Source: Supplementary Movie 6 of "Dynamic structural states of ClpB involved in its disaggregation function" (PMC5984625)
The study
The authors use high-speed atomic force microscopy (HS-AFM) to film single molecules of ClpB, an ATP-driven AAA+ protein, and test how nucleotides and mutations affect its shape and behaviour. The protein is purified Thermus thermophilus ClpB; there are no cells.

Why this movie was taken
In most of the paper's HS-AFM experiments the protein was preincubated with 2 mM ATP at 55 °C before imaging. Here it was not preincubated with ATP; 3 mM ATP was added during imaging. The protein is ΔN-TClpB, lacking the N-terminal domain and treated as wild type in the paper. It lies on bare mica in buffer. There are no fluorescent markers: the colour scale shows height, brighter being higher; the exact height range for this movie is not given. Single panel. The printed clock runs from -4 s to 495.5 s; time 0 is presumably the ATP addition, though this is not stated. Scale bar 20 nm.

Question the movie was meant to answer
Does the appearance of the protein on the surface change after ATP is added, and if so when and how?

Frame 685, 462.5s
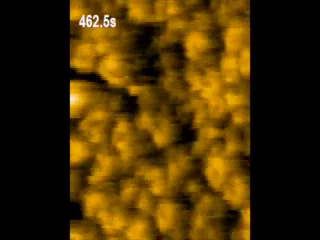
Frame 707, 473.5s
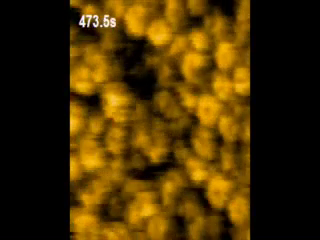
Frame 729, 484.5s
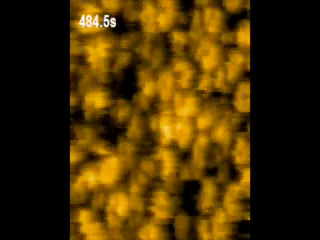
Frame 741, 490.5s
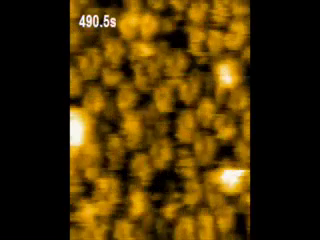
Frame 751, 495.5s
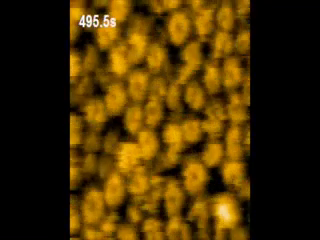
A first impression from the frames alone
A crescent curves round, opens as an arc, fills in and becomes a pored ring. Seen: a crescent at 464.5 s curves nearly round by 466.5 s, is an arc open toward the gap at 470.5-471.5 s, a taller filled lump at 473.5 s, then a pored ring from 475.5 s to 483.5 s. Inference: this could be one ClpB ring opening and closing at an interface, a partial oligomer gaining subunits, or an overlying neighbour leaving an intact ring. The tall filled step is the least explained: a subunit or fragment may ride over the opening before inserting, or the ring may tilt or become spiral. Because this protein was not preincubated, the sequence may capture assembly rather than only cycling of a mature ring.

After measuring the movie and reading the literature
An open ClpB arc becomes a closed ring
At one spot in a crowded protein layer (one event, one movie), a C-shaped ClpB assembly passes through a short, tall, filled-in stage and within about four seconds is a closed ring with a central hole, but the movie cannot tell whether the ring simply closed or picked up a neighbouring piece.

ClpB works as a six-membered ring, and this movie was taken to show rings forming after ATP reaches protein not given ATP beforehand. First, what could not be settled: calibrated volume and full-rate tracking, the tests that would separate closing from growing, cannot be run on this levelled, rescaled, half-sampled video. Everything below concerns one event at one site.

The sequence is real. After drift correction the particle is a crescent around 464-466 s, nearly closed at 469.5 s, a clear C facing the gap at 470.5-471.5 s, knobs at 472.5 s, a bright filled mass at 473.5 s, a rod at 474.5 s, and a pored ring from 475.5 s until the field moves at 484.5 s. Its low side keeps a similar direction before closure, and the rim is almost even at 475.5 s (gap fraction 0.09), though later ring frames reach 0.54, overlapping the near-closed 469.5 s frame (0.47). The tall step exceeds the same particle in every other frame (3.04 frame-SD against about 1.9-2.6), although frame contrast is also raised then. Sharpness does not change.

The cause is untested. A separate lump sits just below the C, merges with the filled mass and is gone when the ring appears. The arc's brightness rises about 30% as the lump's falls, as insertion would predict. Against that, 379 of 1563 peaks in this layer are lost from one second to the next, a spot to the left brightens at the same moment, the lower box brightens again from 479.5 s, and normalised total brightness shows no step.

Simple closure explains the same frames. The particle was near-closed before the C, and arc and ring have similar outlines. In the Y494D mutant movie one isolated tall crescent becomes a lower pored ring between 3.5 and 3.9 s, and in Movie 8 bright knobs precede a re-formed ring. The tall step does not require a rider. Neither movie shows un-preincubated protein, so assembly has no replicate.

The paper reports gradual ring formation in this movie, calls the open form a likely intermediate toward closed rings, shows C-shaped oligomers, and reports interchange and shuffling. Supplementary Fig. 13 gives stills without following this event. A limited search found no paper tracking it.

I judge it one confirmed example of a known behaviour: closure of one open oligomer about 50%, recruitment about 30%, particle substitution about 15%, artefact about 5%.

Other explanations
1) The C recruits the adjacent lump and closes (assembly or shuffling): about 30%. For: lump at about (120,117) at 470.5-472.5 s, merged at 473.5-474.5 s, gone at 475.5 s; arc box gains about 30% as the lump box loses a similar amount. Against: 379 of 1563 peaks (24%) in this layer have no counterpart within 8 px one second later, so the loss may be chance; the box to the left brightens at 475.5 s (12k to 33k), so the lump may have moved there; no step in normalised union brightness; the lower box brightens again from 479.5 s; an open shape can read dimmer with no missing subunit.
2) Different particles, or an overlying neighbour leaving an intact ring: about 15%. For: crowded layer, failed fits at 473.5-474.5 s, unseen 0.5 s frames, unclear frames at 467.5-468.5 s. Against: arc and ring centres agree within a few px.
3) Tip, parachuting or display artefact alone: about 5%. For: the right-hand neighbour also first fits as a ring at 473.5 s, and contrast rises in that frame. Against: sharpness is constant, the dark gap persists while the rim closes, and the neighbour's earlier low side was mostly at other angles (about 220-290 degrees), though those control fits are poor.

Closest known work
Nearest opened: PMC5984625 (the source). Same protein and method; open, closed and distorted interchange, arc proposed as ring intermediate, shuffling. Left as new: only that this one arc-to-ring event in Movie 6, with a tall filled step and a nearby lump, is followed second by second.
PMC8376356 (opened with search words, no matching passage; abstract seen): 3D modelling of ClpB AFM classes; no assembly event found in what I read.
PMC9418332 (abstract only): HS-AFM of perforin-2 rings with frequent ring opening; different protein.
PMC11957059 (abstract only): KaiC-CI hexamers disassemble into two oligomers for shuffling; chromatography.
PMC5684232 (abstract only): HS-AFM of proteasome alpha7 double-ring disassembly.
PMC5540906 (abstract only): review of ClpA, ClpB, Hsp104.

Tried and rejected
Volume test (the reader's proposed check): run on brightness, not decisive and self-conflicting. Raw sums rise slightly (126-148k to 136-166k), normalised union is flat; frames are levelled to nearly the same mean (207-211).
Lump disappearance as proof of insertion: rejected as proof, 379 of 1563 peaks vanish per second.
Neighbour ring as time control: weak, misfitted before 473.5 s.
Tip sharpening at closure: rejected.
Whole-field ring count: detector too insensitive; it misses the target itself in 4 of 9 ring frames.
Not run: 0.5 s tracking (frames not decoded), calibrated height, search for matching arc-to-ring events elsewhere in Movie 6. A check failed.

